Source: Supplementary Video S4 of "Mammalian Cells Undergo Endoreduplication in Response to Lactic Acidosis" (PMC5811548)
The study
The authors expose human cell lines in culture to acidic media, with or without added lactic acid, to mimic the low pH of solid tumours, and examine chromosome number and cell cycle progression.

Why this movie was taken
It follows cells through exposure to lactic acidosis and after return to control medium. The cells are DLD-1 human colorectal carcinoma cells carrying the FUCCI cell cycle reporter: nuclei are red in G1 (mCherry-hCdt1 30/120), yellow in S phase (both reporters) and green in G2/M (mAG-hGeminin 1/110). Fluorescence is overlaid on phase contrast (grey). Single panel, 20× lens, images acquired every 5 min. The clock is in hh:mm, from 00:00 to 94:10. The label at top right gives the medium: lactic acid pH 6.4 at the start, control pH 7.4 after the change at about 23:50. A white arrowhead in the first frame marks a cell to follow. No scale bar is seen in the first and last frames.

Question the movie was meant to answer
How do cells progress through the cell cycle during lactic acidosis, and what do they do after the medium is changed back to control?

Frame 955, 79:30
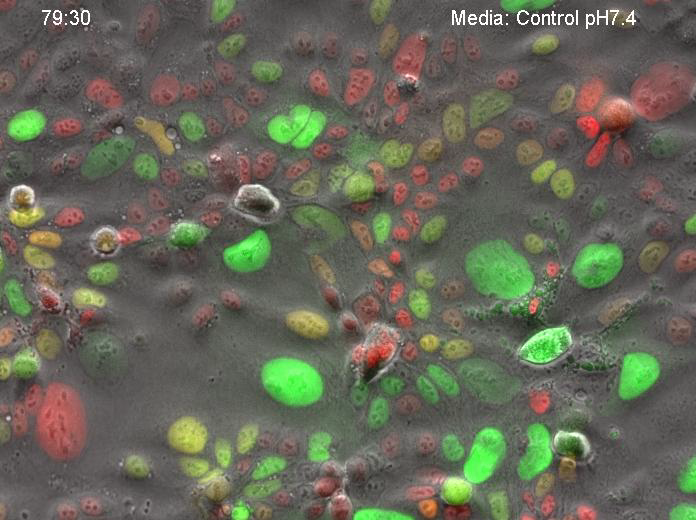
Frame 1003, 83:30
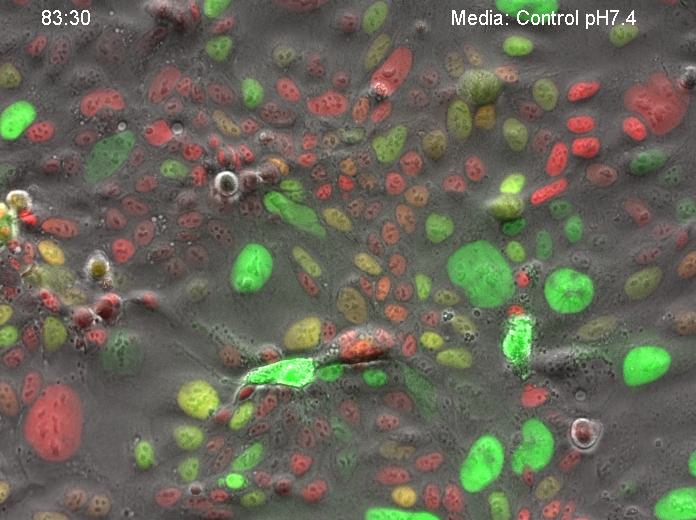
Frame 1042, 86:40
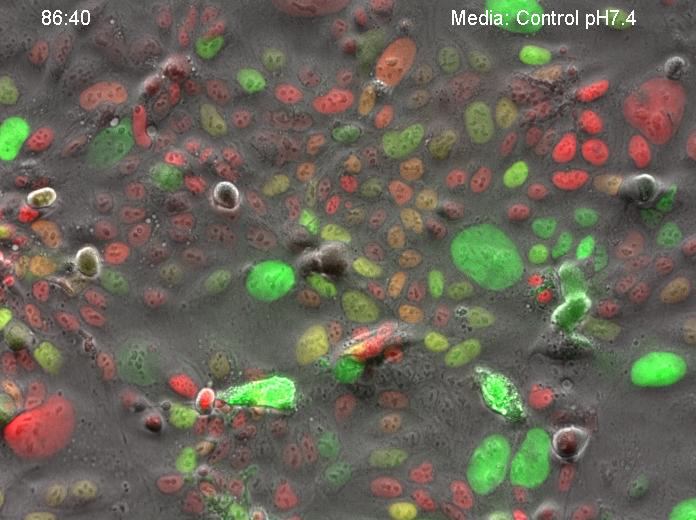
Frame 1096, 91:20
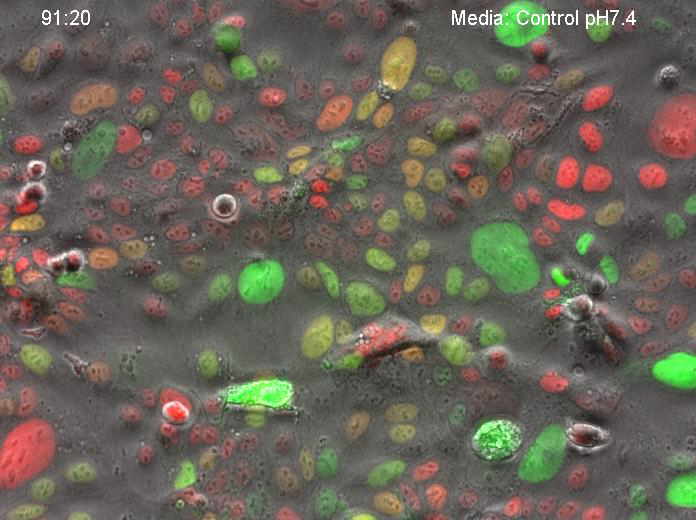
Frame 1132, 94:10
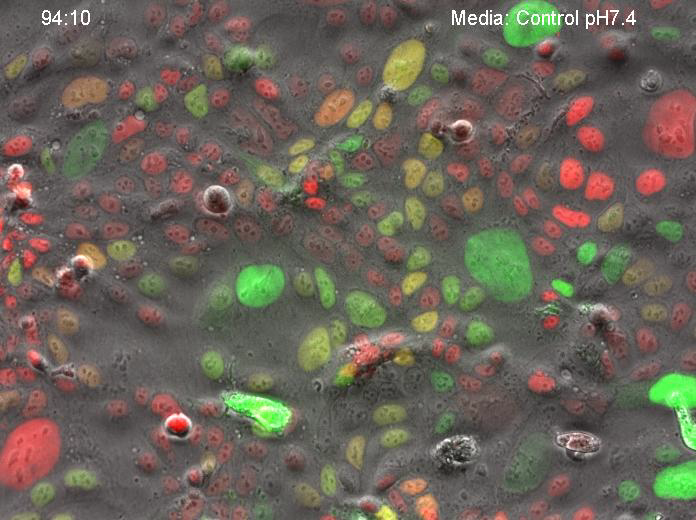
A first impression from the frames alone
Neighbouring giants lose hGeminin one after another without mitosis, long after acid removal. One giant fades from about 78:00 to 83:00, another from 86:30 to 90:00 and its partner during 91:20-94:10, each in a flat undivided nucleus; the first then gains hCdt1. This resembles skipping in acid but happens 54-70 h after return to pH 7.4, so polyploid cells may adopt an endocycle that no longer needs acid. The clustering could mean related cells that share a state, or a local stress from the dying beaded giant, or plain chance.

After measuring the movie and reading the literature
Four giant cells leave G2 without dividing
Two to three days after acid was removed, four giant colon cancer cells in this movie lost their pre-division marker without dividing; one regained the early-cycle marker, and none was seen to copy its DNA again before filming ended.

First, what could not be tested. The claim of an acid-independent endocycle needs DNA content or EdU, and at least one renewed S phase after the green is lost. Neither stain exists, and renewed S phase was seen in 0 of 4 giants before the movie ended.

What is seen is narrower and real. Giant nuclei that stay green are cells held with a stable geminin reporter, usually in G2. Three of 17 green objects over 700 px at 75 h lose that signal over a few hours while flat and undivided: A at 78-83 h, B at 85-90 h, C at 91-94 h. A fourth, E, had done so at 65-73 h, over 300 px away. Chosen reference giants stayed lit, with drifts of up to about 17%. A faint red nucleus builds at A's site, so hCdt1 returns in 1 of 4; B, C and E stay without it. E even regains a little green.

The suggested cluster, and stress from the beaded cell, are not supported: E is remote, and B had lost more than half its signal before the beaded cell lay over it. S5, the other release movie, has 4 similar losses after 48 h among 8 hits, one turning red, but I did not trace those cells back. The untreated movie gave only a true division and is too short to be a strong control; hits in continuous acid were not checked by eye.

History was traced for A and C. They were a touching pair, red at 29-41 h, yellow by 41-47 h and green from about 50 h, so the cycle that ended without mitosis ran at pH 7.4. At about 27 h one of them, C by position, had gone from yellow to red without division. That makes a double reset probable in one cell, starting from yellow, so complete replication was not shown.

The source paper reports skipping in acid and in about 25% of S/G2 cells in their first cycle after release (Fig 4h,i). Repeated endocycles are known in FUCCI cells after paclitaxel, and G2 exit to a polyploid G0 under genotoxic drugs. What remains is a late, second-cycle example in two cells. A lasting G2 exit is more likely than a continuing endocycle. APC/C-Cdh1, higher ploidy and independence from acid are inferences.

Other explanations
1. Lasting G2 exit (quiescence or senescence): about 60%, included in the 85% above. For: green phase of about 30-43 h in A and C; E without red for about 15 h after the loss; 0 of 4 enter S. Against: A and one S5 giant regain hCdt1, though that fits an arrested G1-like state too. 2. Membrane leak or death: about 7%. For: dying cells nearby. Against: C's phase outline persists, losses take hours, A's site gains red. 3. Defocus or cover by another cell for all four: about 3%. For: beaded cell over B from 88:20. Against: B had already gone from 150 to 66 by then; reference giants stay lit. 4. Local stress from the beaded cell as the cause: about 10% for B, less for the rest. A faded before the cell lay over it and E is over 300 px away; no spatial statistic was run. 5. Shared lineage: possible for A and C only (touching at 26 h; sisterhood not shown); B is a separate cell when traced to about 40 h.

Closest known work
PMC5811548 (source, opened): same cells, mitosis skipping after acid removal; scored for the first cycle only. PMC5177773 (opened, passages): nearest for repetition; paclitaxel-treated FUCCI Hey cells make two red-to-green changes without mitosis in 20% of giant cells, so repeated endocycles after a stress are known; drug and cell line differ. PMC12871375 (opened, passages): G2 exit and endocycling under PARP inhibition, through a polyploid G0 from which 20% of MCF7 cells enter a second S phase; after drug removal it stresses return to mitosis. PMC7619399 (abstract only): p53-p21 mitotic bypass. Left as new: only the lateness, in 2 traced cells, of a G2 exit in a cycle run wholly at pH 7.4 after lactic acidosis, and a probable double reset in 1.

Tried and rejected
Duplicated or jumping frames; bleaching and global defocus. Cluster as a special feature: not supported, because E lies over 300 px away and S5 events are scattered, but no formal test was run. Seeded backward tracker failed for A and merged C with a red cell; both were followed by eye. S5 hits at (86,37), lost at the frame edge, and (326,235), object switching, rejected. One batch gave no output and was repeated for S2 and S3. Four literature searches turned up no acidosis paper with repeated endocycles; that is a limited search, not proof of absence.

